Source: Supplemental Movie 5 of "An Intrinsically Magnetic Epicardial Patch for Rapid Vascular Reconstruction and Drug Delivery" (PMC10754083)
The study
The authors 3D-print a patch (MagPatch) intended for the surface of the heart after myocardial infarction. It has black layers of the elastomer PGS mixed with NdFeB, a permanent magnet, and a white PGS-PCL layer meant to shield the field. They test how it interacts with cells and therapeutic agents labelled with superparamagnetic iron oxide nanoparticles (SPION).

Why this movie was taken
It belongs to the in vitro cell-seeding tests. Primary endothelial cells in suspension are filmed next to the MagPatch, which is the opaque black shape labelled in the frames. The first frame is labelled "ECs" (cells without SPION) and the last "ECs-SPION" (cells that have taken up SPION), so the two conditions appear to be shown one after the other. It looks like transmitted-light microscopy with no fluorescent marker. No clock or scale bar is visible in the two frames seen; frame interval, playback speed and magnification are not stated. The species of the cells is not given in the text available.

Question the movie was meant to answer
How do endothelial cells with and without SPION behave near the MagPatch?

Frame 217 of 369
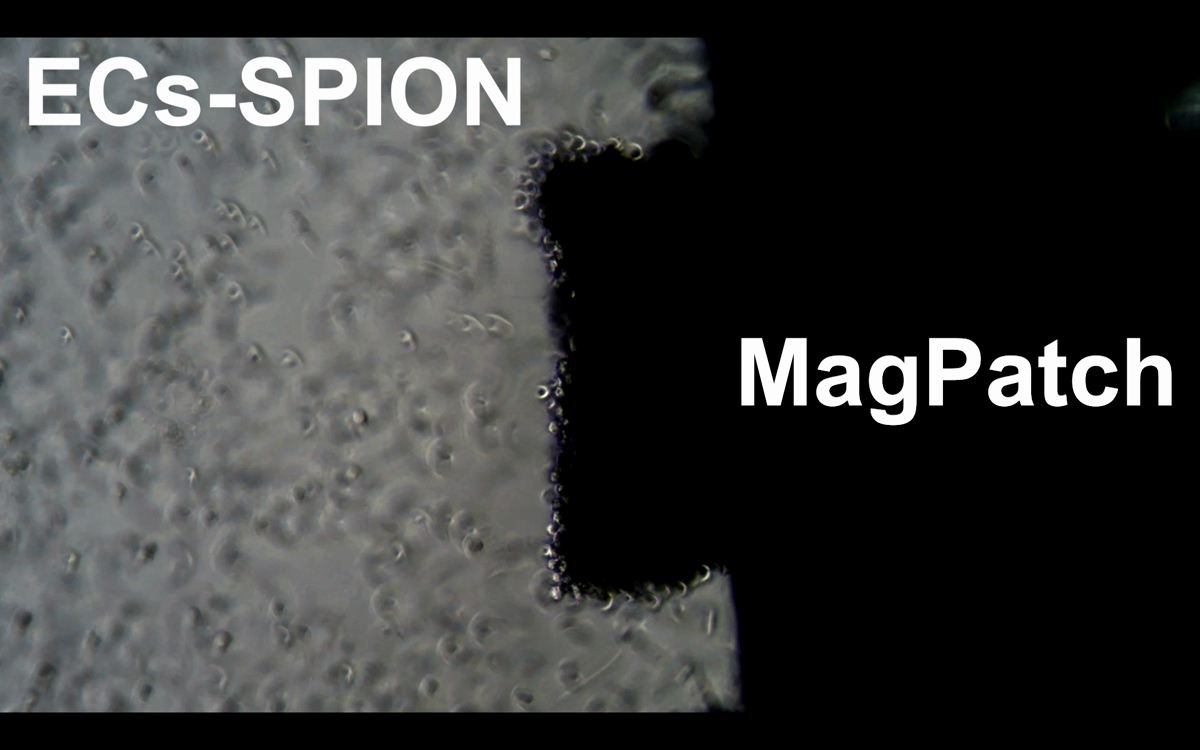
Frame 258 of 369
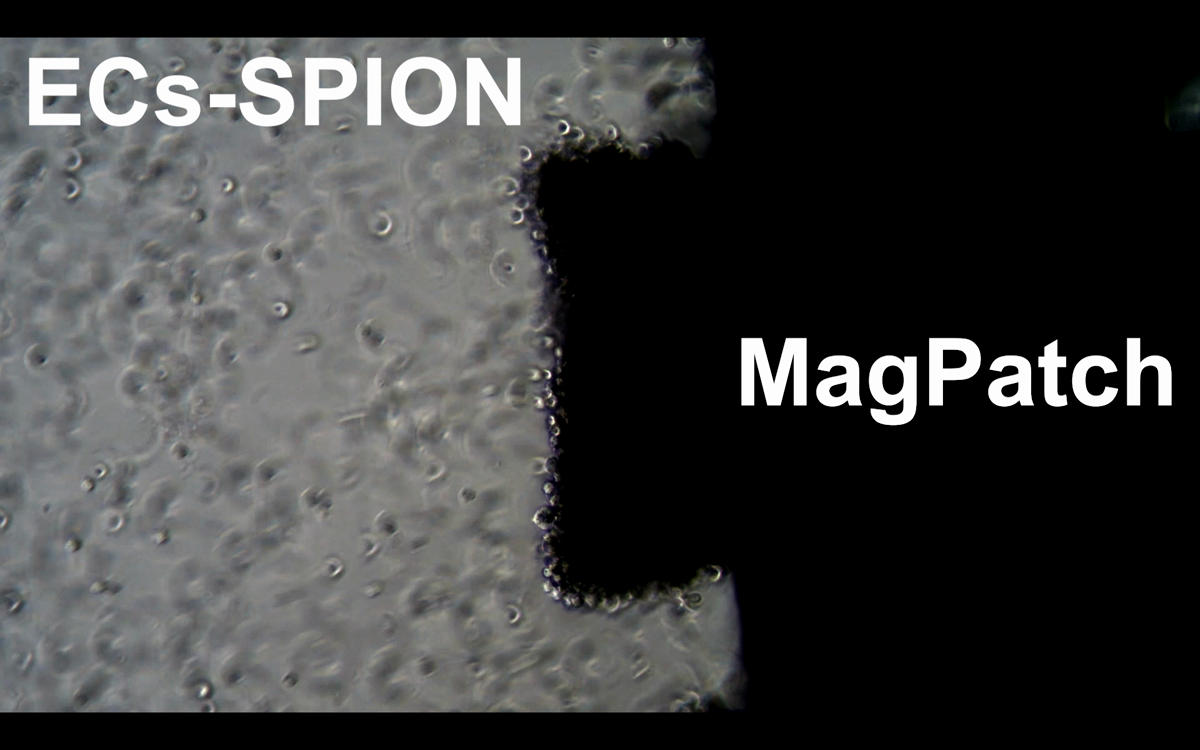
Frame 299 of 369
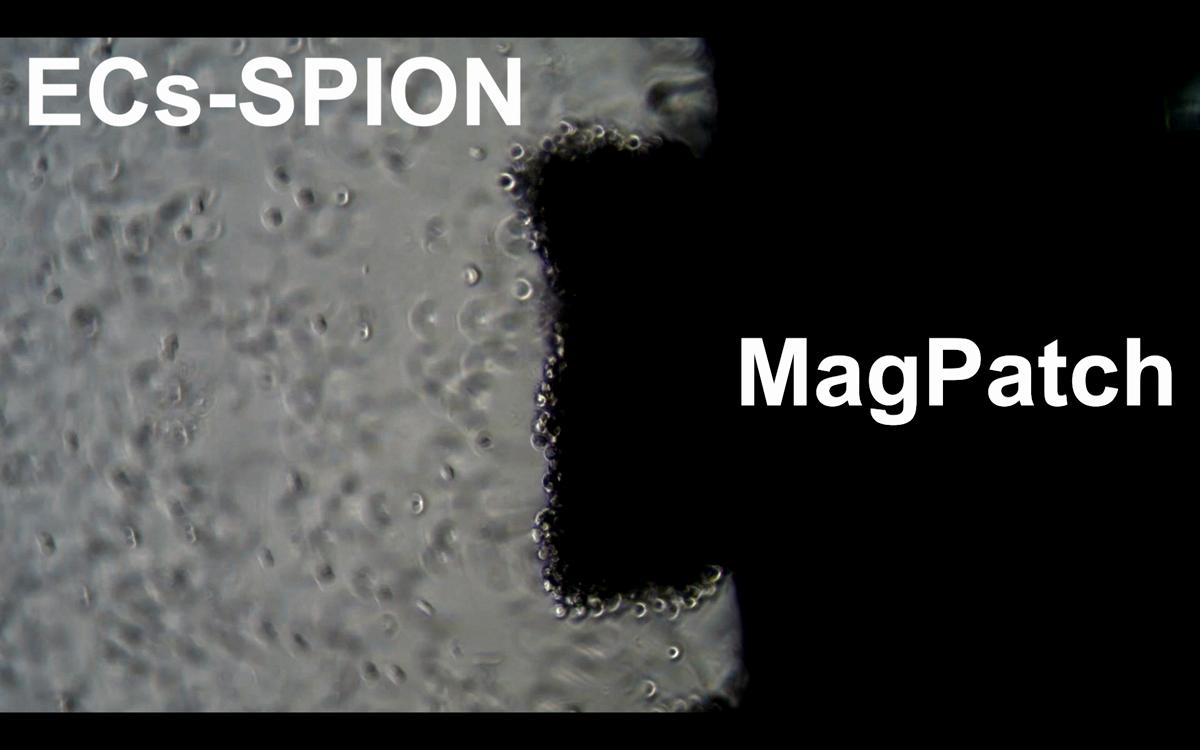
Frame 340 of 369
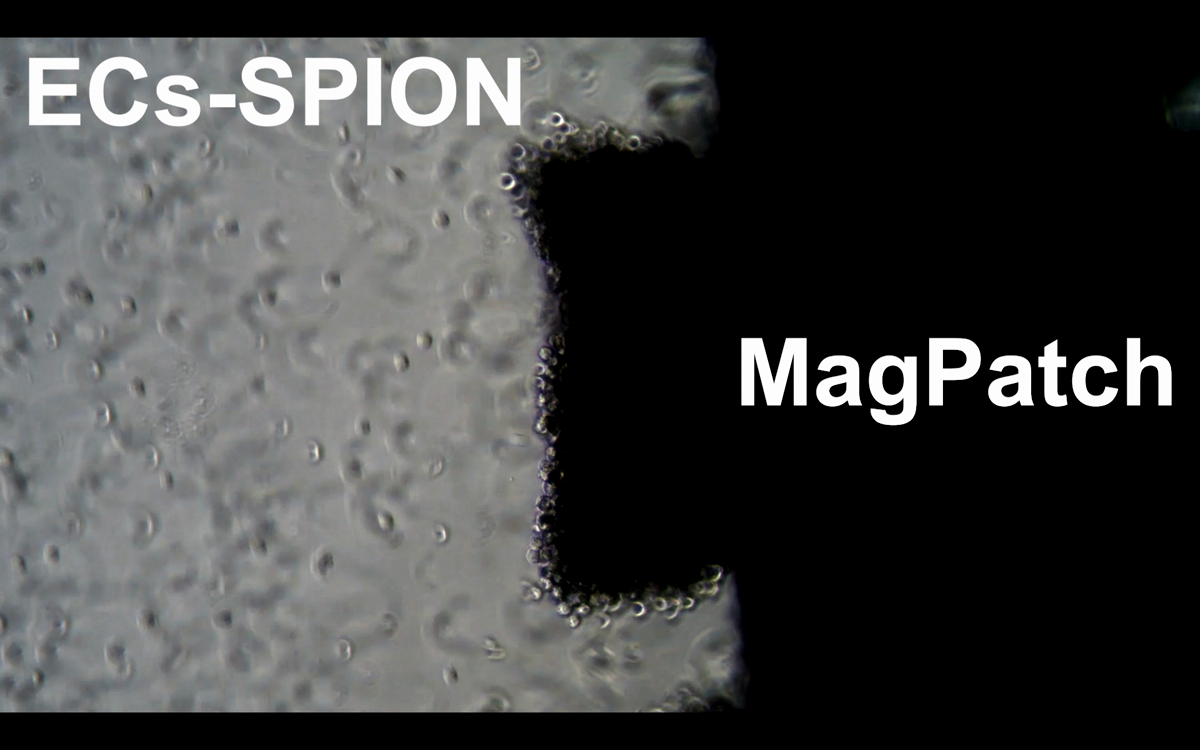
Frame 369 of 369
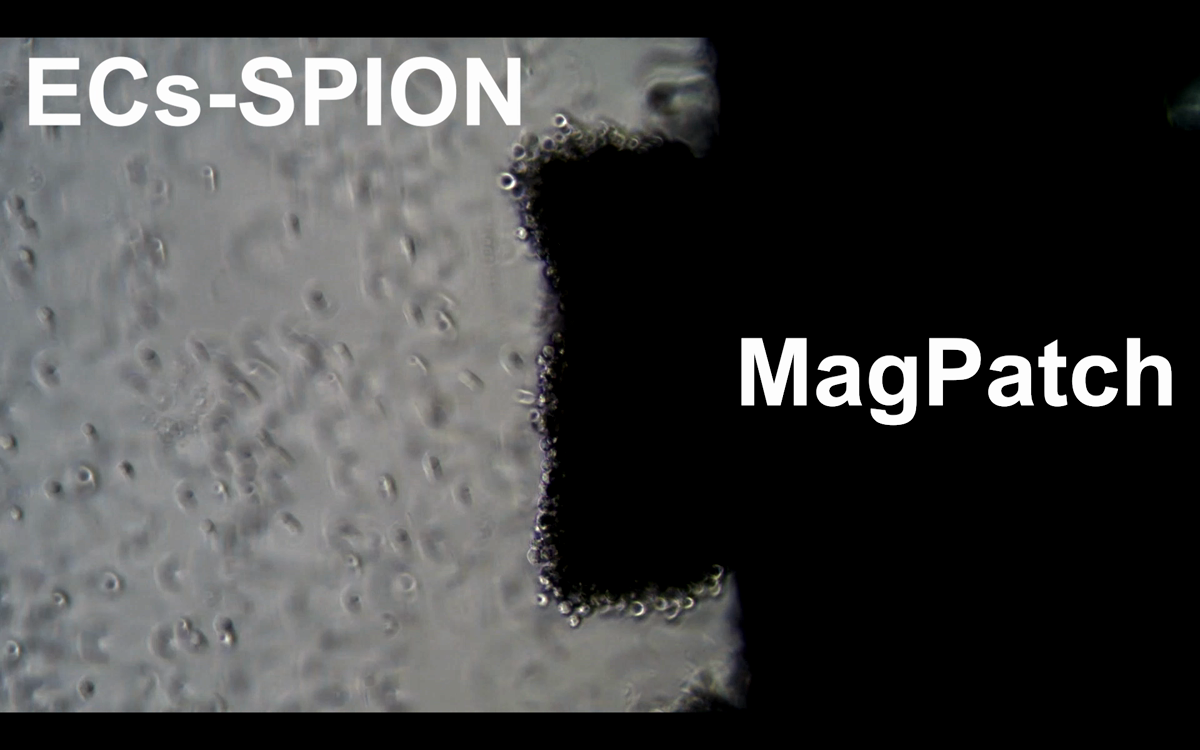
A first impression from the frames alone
Two arrival behaviours: some SPION cells snap onto the row while equally close neighbours creep or linger. Seen: some sharp cells cross about their last three cell diameters within one to a few displayed frames and stay, while others arrive at drift speed or slower. Known: magnetic force on a cell scales with its iron content and the local field gradient, and the gradient is generally steepest at a magnet's edge. Inference: a short capture zone with a threshold set by SPION load would separate strongly from weakly loaded cells, so approach speed could report single-cell uptake. Height relative to the patch edge could produce the same split.

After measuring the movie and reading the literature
Magnetic cells reach patch at unequal speeds
Among 13 iron-loaded cells followed near a magnetic heart patch, some moved several times faster than others at similar distances, but individual cells also sped up as they neared it, and the movie cannot tell whether iron load, height or local flow explains the differences.

The claim that iron load splits cells into two arrival types needs three tests this movie cannot supply: matched height, iron per cell, and flow from non-magnetic beads. The cause is therefore untested.

What is seen is a wide spread of approach speeds near the patch. In 2 of 6 streak frames a cell crosses the last stretch within one exposure and is sharply docked in the next: about 30 px at frame 236, roughly 70-80 px at 366. Blur within one exposure cannot come from dropped frames, and bulk near-face drift in those two frames was 10 and 4 px. The other four streaks have no clear docking. Streaks concentrate near the face after frame 260, less clearly at a lower threshold, and not before frame 260.

Thirteen hand-picked cells (14 tracks; H and P are one cell) had mean speeds from 0.8 to 14 px/frame, with intermediates and a single skewed hump of step speeds. Only 5 of 13 exceeded bulk drift by more than 4 px/frame, and a tenfold ratio of means rests on cell A alone. In unlabelled cells, near-face tiles moved no more than about 1 px per frame towards the patch, in a clip with different flow and sampling.

The two-class reading does not hold in the cells followed. A lingered for 12 frames, then moved about 17 px and appears docked; H/P, slow at first, also reached the row. T2, F and C sped up as they approached. A cell's iron does not change in a few frames, so position or flow must account for these changes within a cell. That does not exclude iron differences between cells.

Height is a plausible part of the position effect. By eye, several cells turn from dark and haloed to bright as they speed up. The measured support is mixed: brightness correlates with speed (rho 0.38, non-independent steps), but T2's turn is not confirmed, only 3 of 7 fast tracks measure bright, and slow D and P are bright. In-plane distance alone did not predict speed (rho 0.11).

The paper shows capture through counts, stills and a detachment force, and mean iron uptake; in the passages and figures opened it gives no approach speeds. Reading nanoparticle load from a cell's speed is already established in PMC4019469, and a height-bound capture phase is modelled in PMC10745660. What remains is a new setting for known physics.

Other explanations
1. Iron load is the main cause and speed reads uptake (about 25%). For: force scales with iron; Fig. S3b shows roughly 85% labelled and 77 pg/cell at 600 ug/ml (read off the plot), so some 15% may be unlabelled; cells at similar in-plane distance differ several-fold. Against: slow A and H/P later reached the row; no iron was measured per tracked cell.
2. Sharp capture threshold or two classes (about 5%). For: near-face streak excess after frame 260. Against: one hump of speeds, intermediates B and P, A lingering and then docking.
3. Local flow not captured by the bulk estimate (about 7%). For: only 5 of 13 cells exceed bulk by more than 4 px/frame; strong sloshing; no non-magnetic tracer. Against: 30-80 px streaks where bulk dx was -1 to 10.
4. Cell size or clumping (about 2%). H/P looks larger and slower than N beside it; one pair only.
5. Playback artefact (about 1%). Display speed unknown, but no repeated frames, and blurred and sharp cells share one exposure.

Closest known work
Nearest: PMC4019469 (opened, passages). Single-cell magnetophoresis: each cell's velocity gives its nanoparticle number by Stokes balance; velocities are broadly distributed (N=1000) with cell-to-cell variation; it credits Wilhelm et al. 2002. Same: unequal speeds of iron-loaded cells, speed as uptake readout. Differs: calibrated field, constant speed, no patch edge. What is left as new is only the setting: unequal, accelerating arrivals at a magnetic tissue patch.
PMC10745660 (opened, passages): simulated bead-tagged cells pass through initial, competition and capture phases set by height above the magnet and affected by bead density. Theory only.
PMC11809402 (opened, passages): iron-loaded endothelial cells attracted to a magnetic implant surface, about 23 pg iron/cell; endpoint density, no approach tracks in the passages read.
Not opened, listings only: PMC4536140, PMC9719552.

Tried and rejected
First streak detector found nothing even in known streak frames; its null was discarded. A loosened version fired everywhere. The final version still misses frame 256. Automatic docking detection was swamped by passing cells (319 events). Tiny specks tried as flow tracers drifted about 2-3 px/frame in x, but tracking was poor and their magnetism is unknown. Tracks G, J, K, L drifted off target and were excluded. Counting H and P as two cells was an error, now corrected. N and P as a fast/slow pair fails as two fates: both docked. A as a permanent lingerer fails: it appears docked from about frame 290.

